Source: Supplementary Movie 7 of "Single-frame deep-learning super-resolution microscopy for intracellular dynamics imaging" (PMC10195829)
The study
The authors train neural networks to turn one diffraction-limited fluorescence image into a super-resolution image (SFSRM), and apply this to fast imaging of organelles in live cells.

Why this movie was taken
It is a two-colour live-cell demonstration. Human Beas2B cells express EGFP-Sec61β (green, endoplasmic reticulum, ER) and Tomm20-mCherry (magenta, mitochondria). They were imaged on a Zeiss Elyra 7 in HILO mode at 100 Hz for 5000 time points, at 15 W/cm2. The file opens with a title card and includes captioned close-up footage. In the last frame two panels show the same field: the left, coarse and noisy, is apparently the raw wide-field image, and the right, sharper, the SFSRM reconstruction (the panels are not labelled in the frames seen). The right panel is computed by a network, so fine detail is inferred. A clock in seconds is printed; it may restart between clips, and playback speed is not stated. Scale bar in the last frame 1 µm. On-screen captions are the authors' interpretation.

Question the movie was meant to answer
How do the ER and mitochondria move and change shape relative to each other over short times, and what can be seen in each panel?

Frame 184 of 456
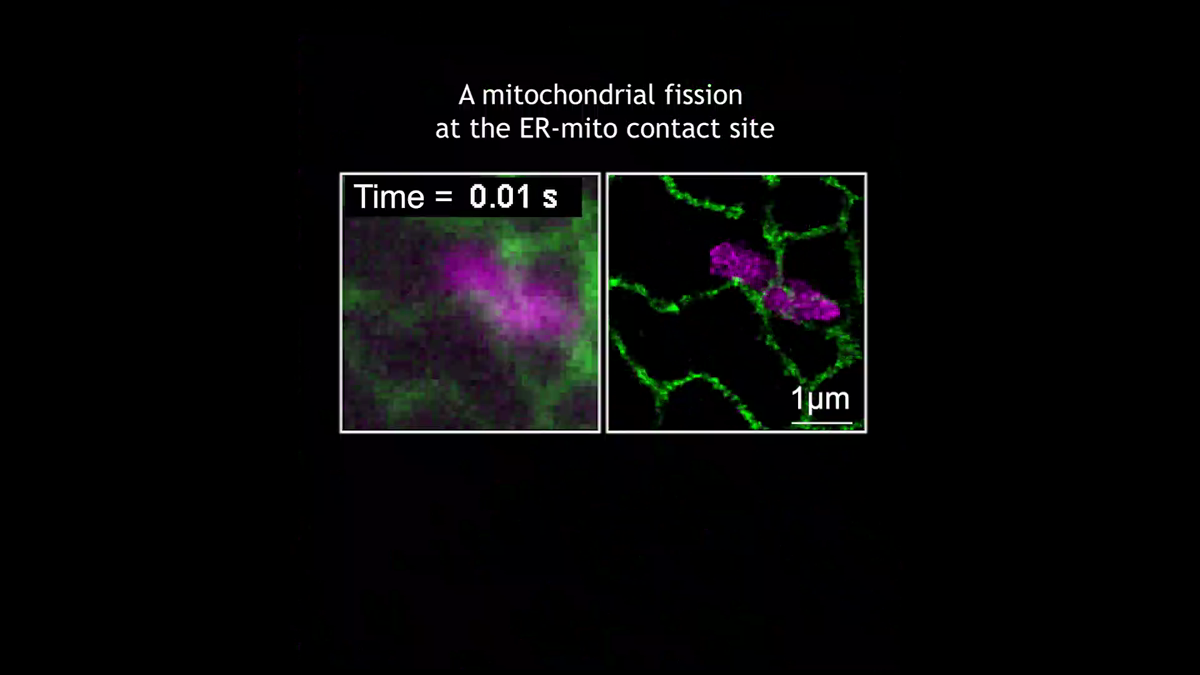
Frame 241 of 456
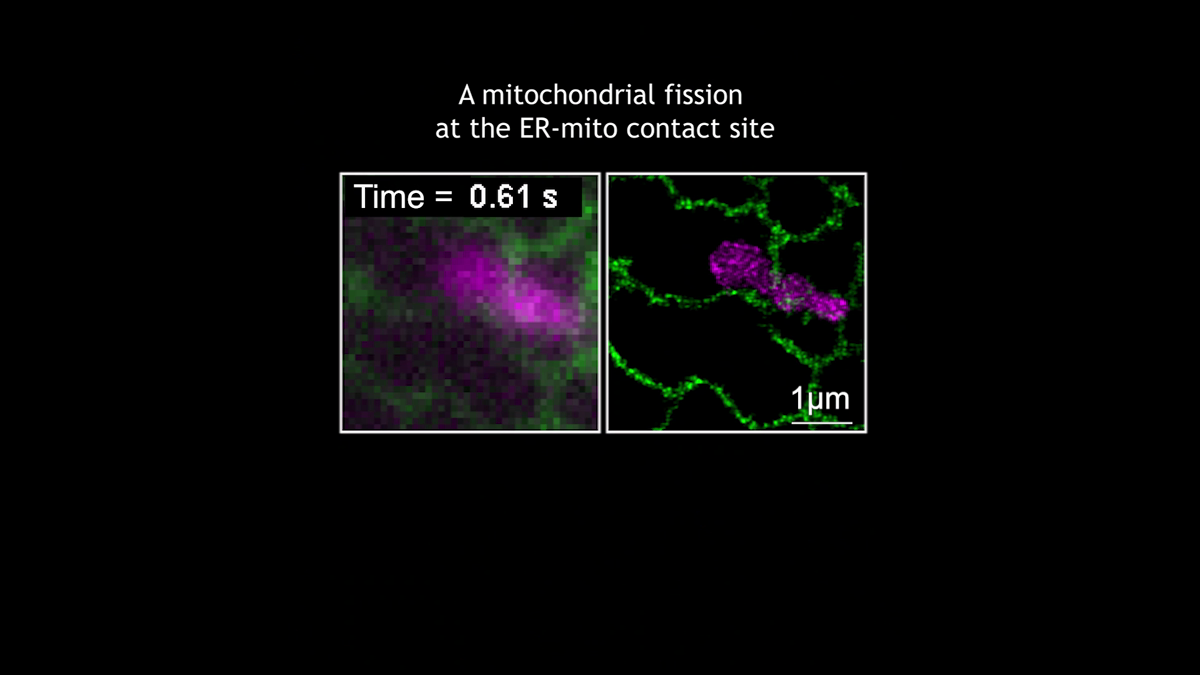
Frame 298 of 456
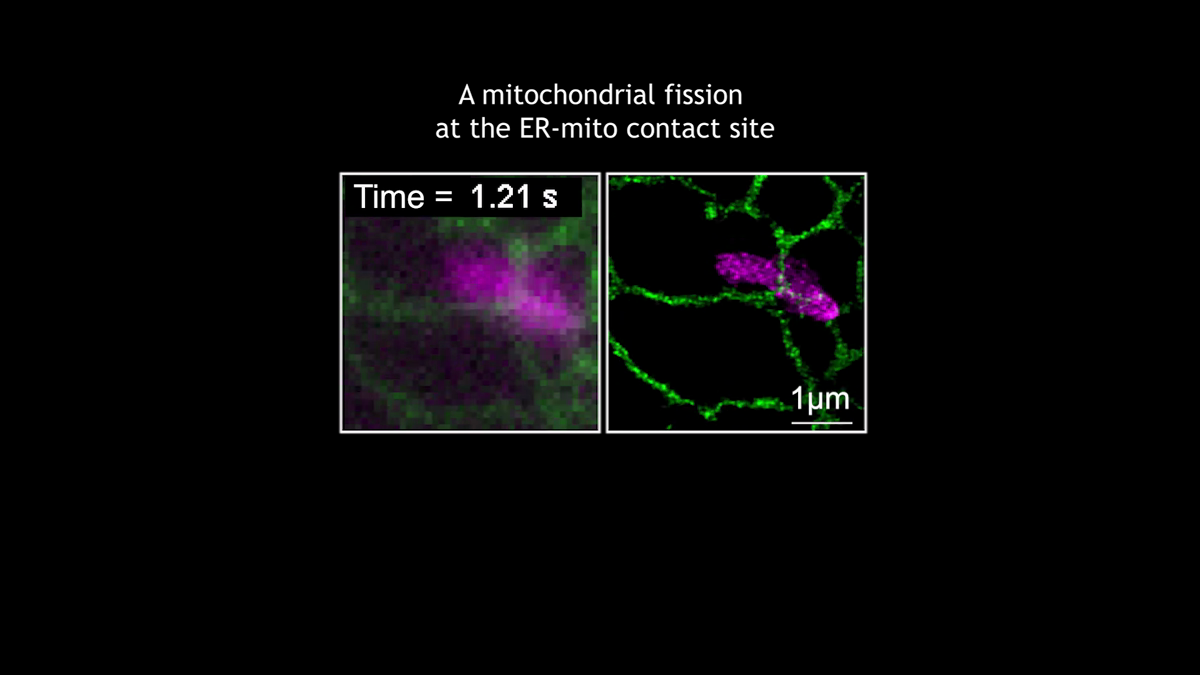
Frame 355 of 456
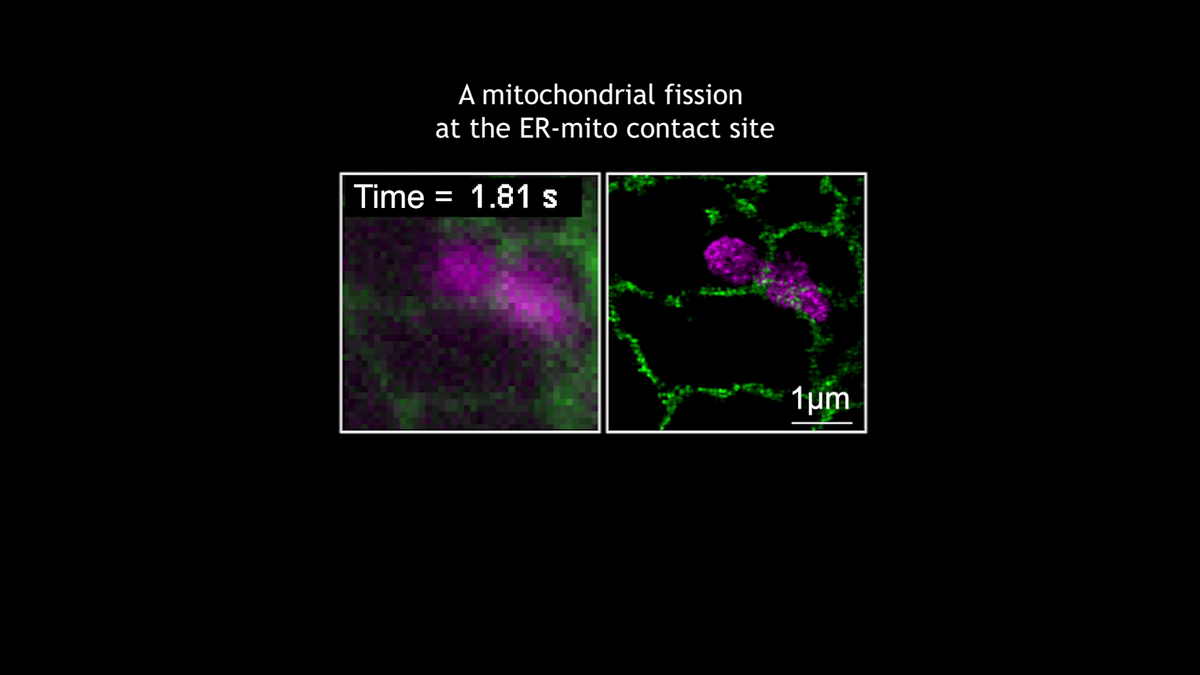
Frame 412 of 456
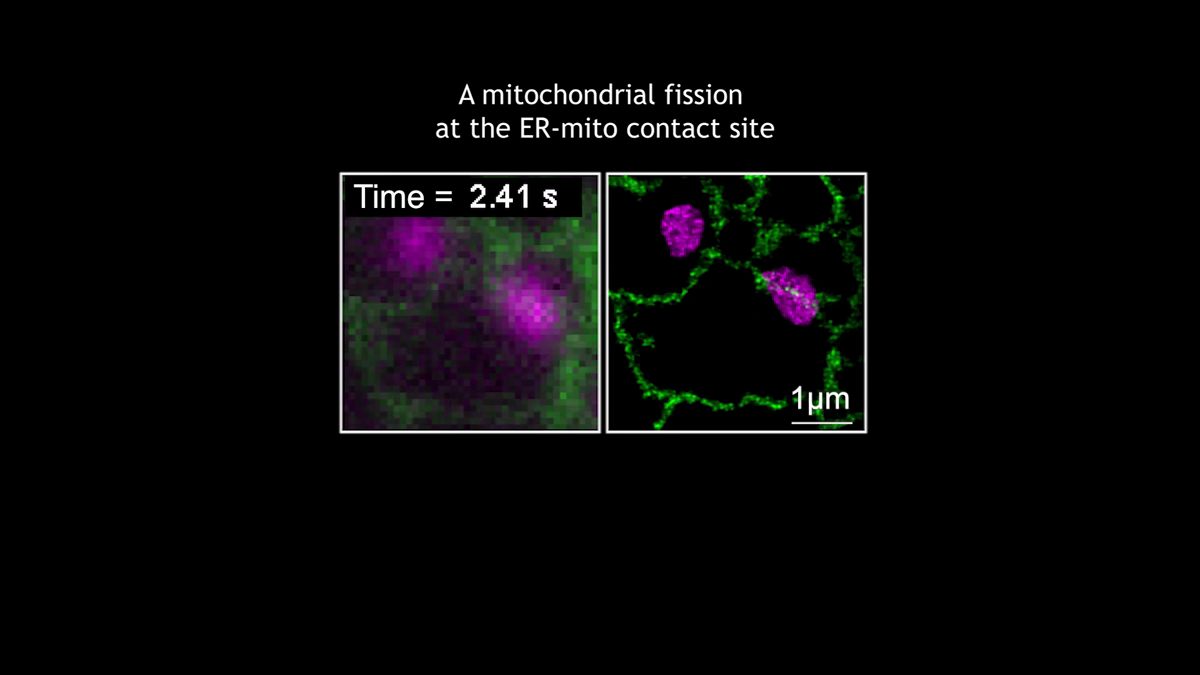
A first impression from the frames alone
Narrowing at an ER crossing reverses and recurs before the mitochondrion parts. Seen: the halves align into one body by about 0.3 s, look like two lobes with the inner half swung upright near 0.7 s, nearly close up at 1.1-1.2 s, narrow again from about 1.3 s, ease near 1.6 s, and part at about 2.05-2.1 s. Both panels show two lobes at the narrow moments. Known: ER wrapping, actin and Drp1 constriction are usually described over seconds or longer. Inference: the neck may fluctuate between narrow and wide states, as in tension-driven pearling, with scission captured from one narrow state, instead of tightening steadily. The swinging of the inner half suggests that the neck was already flexible about 1.4 s before parting. Two touching mitochondria rocking apart would look similar.

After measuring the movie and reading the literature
Two mitochondrial halves swing apart, return, then part
In the one event filmed, the two halves of a small mitochondrion beside an endoplasmic reticulum tubule move apart, come back within about half a second and later separate, and most of the apparent thinning of the waist is what blurred images of two lobes changing their spacing would give.

What could not be tested comes first: nothing here measures membrane continuity, Drp1, actin or tilt, and there is one event in one cell.

The first reader saw a short mitochondrion, crossed by an ER tubule, narrow, recover and narrow again before it parted. That sequence is in the raw Tomm20 panel as well as in the network's picture. The neck signal relative to the dimmer lobe was 0.87 in the first half second, fell to 0.61 at 0.70 s, recovered to 0.91 at 1.1-1.2 s, fell to about 0.75 at 1.3-1.5 s, barely eased at 1.6 s, and dropped for good from 1.9 s. Odd and even frames agree. Total signal stays within about 8% until parting, so bleaching and gross defocus are unlikely. The clock holds: the event appears in the overview at matching times, at the start of the recording. The two scale bars disagree about 1.6-fold, so clip lengths should not be quoted as absolute.

The proposed meaning, a neck fluctuating between narrow and wide states, is not supported. The neck looks thinner when the halves are farther apart (Spearman -0.85; both values come from one fit). I took the two halves after they had parted and slid them together numerically with no bridge. Blur alone predicted neck ratios of 0.89, 0.78, 0.57, 0.43 and 0.19 at spacings of 1.1, 1.2, 1.37, 1.5 and 1.8; the movie gave about 0.88, 0.79, 0.58-0.66, 0.43 and 0.17. Not every window fits: 0.70-0.74 s lies slightly above the curve, while 0.45 s and 1.37-1.41 s lie below it, so some real change at the waist is not excluded. The template lobes are also rounder than the early ones. Most of the record is two lobes moving apart, back and apart again. A stretched continuous waist, two touching mitochondria and tilt all remain possible. The network draws one body until about 2.0 s, but the authors report 10-35% errors at ambiguous junctions.

The paper shows this event as fission at an ER contact (Fig. 7e), seemingly from about 0.87 s of the clip, leaving out the early excursion (inference). The image of Supplementary Fig. 30 was not opened. The paper reports kiss-and-run contacts at 100 Hz. Repetitive, reversible constriction before division, linked to ER contact sites, is known from matrix imaging (PMC5472732).

What is left is one well-timed, sub-second excursion and return before a parting. It needs a continuity test and more events before it says how fission proceeds.

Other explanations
These are not all exclusive.
1. A continuous neck whose own diameter narrows and widens (tension-driven or pearling-like). For: the spacing returns after 0.7 s, SFSRM shows one object until 2.0 s, the 1.37-1.41 s values lie below the no-bridge curve. Against: most windows need no neck signal beyond two blurred lobes, and one waist is not a pearl series. About 20%. Missing test: matrix photoactivation and a direct neck-width measurement.
2. Two already separate mitochondria touching and rocking apart, so no fission in the clip (compatible with the best explanation). For: the no-bridge superposition fits, Movie 2 shows such encounters by eye, and the clip starts at the beginning of the recording, so no earlier history exists. Against: 2 s of joint movement, the rod-like appearance at 0.3 s, the small excess at 0.7 s. About 35%; not separable here.
3. Network artefact at an ambiguous junction. Rejected for the main fall and recovery, which are in the raw panel; it still applies to SFSRM neck detail (the authors report 10-35% errors at such junctions).
4. Focus change or bleaching as main cause. About 5%: total signal is nearly constant and neck changes track spacing.
5. Out-of-plane tilt of one half, shortening the projected spacing. Untestable in one plane; about 15% as a contributor.

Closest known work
PMC5472732 (passages read), nearest: spontaneous, repetitive and reversible constriction of the mitochondrial inner compartment (CoMIC), at conserved sites, linked to ER contact sites and associated with later division. Same: reversible constriction before division at ER. Differs: matrix marker, many long mitochondria, 10-min observation; here one short mitochondrion, an outer-membrane marker, sub-second, and no neck demonstrated. What is left as new: only the sub-second timing of one excursion and return of the two lobes.
PMC13627768 (passages read): review of mitochondrial pearling, reversible and induced within seconds, warning that an outer contour does not prove inner-membrane continuity. Differs: several swellings along a tubule.
PMC9410301 (passages read): spontaneous transient constrictions in Aspergillus; different organism, minutes scale.
PMC11617631 (passages read): double-membrane tube fission under tension; cites Mahecic et al. 2021 (membrane tension governs fission), which a search did not return, so it was not read.
PMC10195829 (source): kiss-and-run interactions, nearest in time scale.

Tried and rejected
- Overview frames after parting as a control for 'two separate bodies at the same spacing'. Rejected: overview and clip bars disagree about 1.6-fold, and once rescaled the post-parting spacing did not return to the pre-parting range in the frames measured. Early overview fits also sit near the image edge. So no real separated pair at matched spacing was available; the superposition is a simulated substitute.
- First template match at scales around 0.44 gave poor correlation (0.67); a wider search found 0.28.
- Transverse neck width in the raw panel was diffraction-limited, noisy and showed no clear trend, so it gives no support for a changing neck width but cannot exclude one.
- Clip fits at 2.34-2.38 s failed (negative neck ratio) because the inner lobe nears the fit boundary; ignored.
- Overview frames include repeats (26/27 and 29/30 give near-identical fits), so they cannot resolve the sub-second changes.
- Kiss-and-run clip of Movie 2: viewed, not measured.

